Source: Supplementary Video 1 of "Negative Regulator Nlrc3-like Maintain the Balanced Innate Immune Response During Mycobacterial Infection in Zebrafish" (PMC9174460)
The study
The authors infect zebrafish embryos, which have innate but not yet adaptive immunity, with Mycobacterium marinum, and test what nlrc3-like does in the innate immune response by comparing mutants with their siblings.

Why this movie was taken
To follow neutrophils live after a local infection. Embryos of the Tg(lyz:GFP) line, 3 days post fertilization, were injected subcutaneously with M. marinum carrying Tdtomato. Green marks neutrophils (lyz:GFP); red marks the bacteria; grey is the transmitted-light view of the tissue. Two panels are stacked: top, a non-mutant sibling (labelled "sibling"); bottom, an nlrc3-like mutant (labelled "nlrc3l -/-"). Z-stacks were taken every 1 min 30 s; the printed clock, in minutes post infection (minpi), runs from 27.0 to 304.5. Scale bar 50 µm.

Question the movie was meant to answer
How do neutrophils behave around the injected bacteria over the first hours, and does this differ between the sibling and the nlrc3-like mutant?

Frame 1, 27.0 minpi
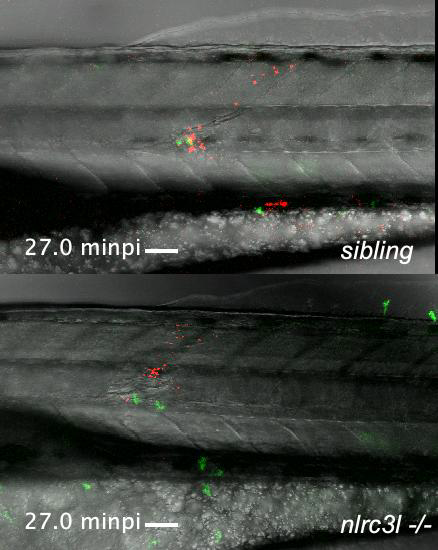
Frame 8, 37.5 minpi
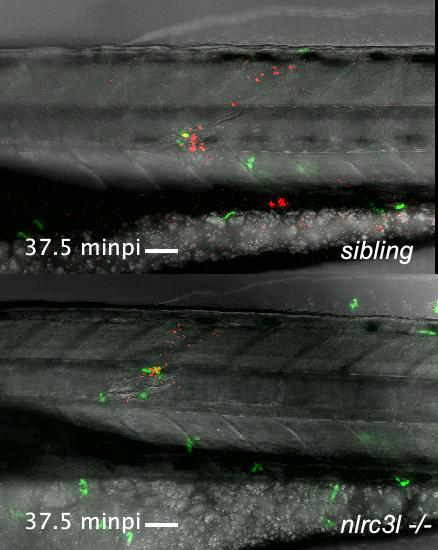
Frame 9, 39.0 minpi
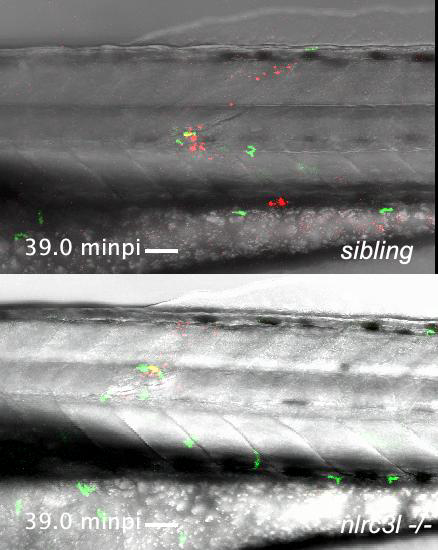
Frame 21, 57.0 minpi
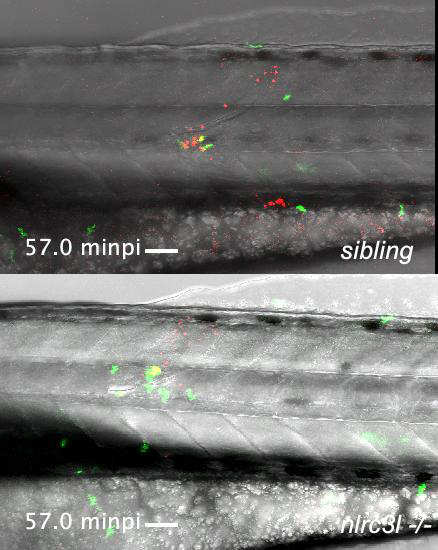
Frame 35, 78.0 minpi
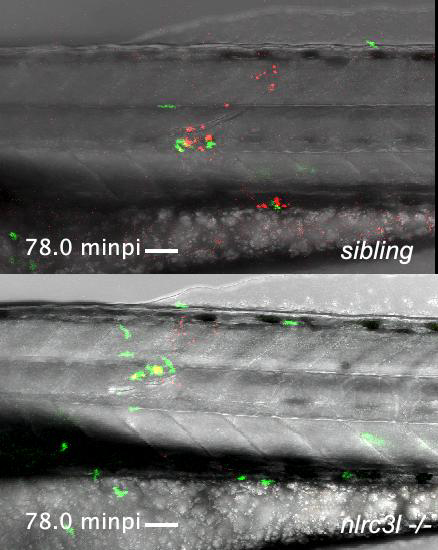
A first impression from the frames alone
Bacteria loosen into many separate spots in the sibling but concentrate in a few neutrophil overlaps in the mutant. Seen: the sibling's cluster starts small and becomes a broader rosette of discrete, mostly lyz:GFP-free spots by about frames 90-186. Most visible mutant bacteria at the main site lie in one or two large overlaps with neutrophils. Knowledge: macrophages readily take up M. marinum and are unlabelled here. Inference: the fish may differ in which phagocyte holds the bacteria, many lyz-negative carriers in the sibling and few neutrophils in the mutant. That is a different phenotype from longer neutrophil stay, and could cause it. Dose, needle depth and signal masking are alternatives.

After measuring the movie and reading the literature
Neutrophils hold most bacteria in one mutant fish
In the one mutant filmed, most visible bacteria at the injection site sat in or under neutrophils from about 37 minutes on, including one bacterial clump carried about by a neutrophil, while in the one normal fish most bacteria lay outside neutrophils; with one fish of each kind and unequal injections, the gene cannot be named as the cause.

The needed tests of cause cannot be run: there is one sibling and one mutant, no macrophage marker, no z-slices and no second movie. Within this pair, the contrast in where the bacteria sit is real, but its wording needs correcting.

In the sibling the main cluster opens out. Red area nearly doubles and spots rise from about 6.6 to 10-11, though the spread partly shrinks again. Most spots lack green. Neutrophils visit, with overlap near the time-shifted null and 0.04 at the end. Fixed red objects do not brighten, so gain is not the cause. Two green-poor red bodies move. One approaches the cluster in frames 55-62. The other leaves it, turns, and meets a neutrophil at frame 134, which may have taken it up. Lyz-negative macrophages are the likely carriers, but that is inference.

In the mutant, neutrophils reach a compact, green-free inoculum and overlap rises from 0 to 80/105 pixels by frame 8, before the display switch. It then stays at 0.82-0.97. Two balls persist. One never moves, so carriage cannot be tested; it could be a macrophage that ate neutrophils. The other travels inside a separate, elongated green cell, with green in 68 of 68 frames from 56 to 124 against nulls of 0.33-0.54. Later frames cannot discriminate, and the last 17 fall below null, 13/17 against 0.96. So neutrophil carriage is well supported for one of two balls. 'Concentrate' is wrong as a trend: mutant red also spreads, and needle-track bacteria stay mostly green-free.

Crowding does not explain everything: at matched green cover, overlap is 0.84 in the mutant and about 0.22 in the sibling, but the seven mutant frames are early and display-affected. Enrichment over the surrounding ring is similar in both fish. The mutant began with half the red and shows disturbed fibres.

The paper uses the movie for neutrophil number. Fig 5C pictures the contrast without comment; Fig 6H-I gives neutrophil counts under DEX; no figure opened splits bacteria by carrier. The nearest opened work shows neutrophil uptake of M. abscessus at local sites; for M. marinum, later neutrophil approach without uptake was reported. nlrc3l mutants already have excess neutrophils.

What remains is a two-fish difference with one clear neutrophil carrier. Whether nlrc3-like decides who takes the bacteria, and whether this holds neutrophils in place, is untested.

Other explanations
1. Superposition by crowding: high nulls allow it for ball 1 and for late frames; against it, ball 2 in frames 56-124 (68/68) and the separate carrying cell. As main cause of the overlap: 0.2.
2. Ball 1 is a macrophage that took bacteria and ate GFP-positive neutrophils, or a dying neutrophil: it is fixed for 178 frames, its green varies while red is steady (R 195, G 99 at frame 171) and it has an orange edge. Not excluded for 1 of 2 balls: 0.35.
3. Dose, depth, wounding or pre-existing neutrophil excess as main cause of the between-fish difference: half the red, bright disturbed fibres by the mutant site, raised neutrophil numbers known in these mutants. 0.5.
4. Display masking of free red: real in early frames (142 of 216 px recovered at frame 10) but small later (247/267 at frame 51; 97% or more in a blank area from frame 71); over the crowded real site, spots merge (9 added, 4 counted at frame 186), so mutant spot number is under-counted. Main cause: below 0.1.
5. Bleed-through: sibling spots, mutant dorsal spots and mutant frame-1 red lack green. Below 0.05.
6. Bacterial growth as cause of the sibling spread: too slow over about 4.6 h (established knowledge). Below 0.05.

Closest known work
Nearest: PMC5091842 (opened): recruited neutrophils phagocytose M. abscessus at initial infection sites in zebrafish; same kind of event, different species and no nlrc3l. 
PMC5529371 (opened): neutrophils near M. marinum without visible phagocytosis, citing uptake through infected macrophages; later times (2-5 dpi). 
PMC9174460 (opened): same movie; neutrophil number only. 
PMC6423059 (opened review): neutrophils eat M. marinum-infected macrophages. 
PMC8148013 (opened): M. marinum is mostly taken up by macrophages within 30-60 min of intravenous infection. 
PMC9110401 (opened): nlrc3l mutants have activated macrophages and raised neutrophil numbers without infection. 
PMC9890051 (opened): local tail-fin infection at 3 dpf, leukocyte numbers and speed. 
Left as new: one neutrophil seen carrying M. marinum within hours of local injection in one nlrc3l mutant, and an uncounted contrast with one sibling. Earlier reports of early neutrophil uptake of M. marinum after local injection may exist outside the open papers searched.

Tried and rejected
First two trackings of ball 2 failed or were patchy (a check jumped to ball 1; a check missed most frames before 80 and gave 1 of 44 without green); replaced by global linking, checked by eye. My earlier reading that similar ring enrichment (2.2 v 1.9) makes neutrophil number a sufficient cause is withdrawn: matched cover still gives a difference, though on few comparable frames. My reading of both moving sibling bodies as arrivals is withdrawn: one leaves first. Drift: 0 px sibling, at most 1.75 px mutant in sampled frames, except mutant frame 1, where registration failed. Gain change rejected by fixed red controls. Free-red masking rejected after about frame 50 but not before. Searches for nlrc3l and carrier partition found nothing.

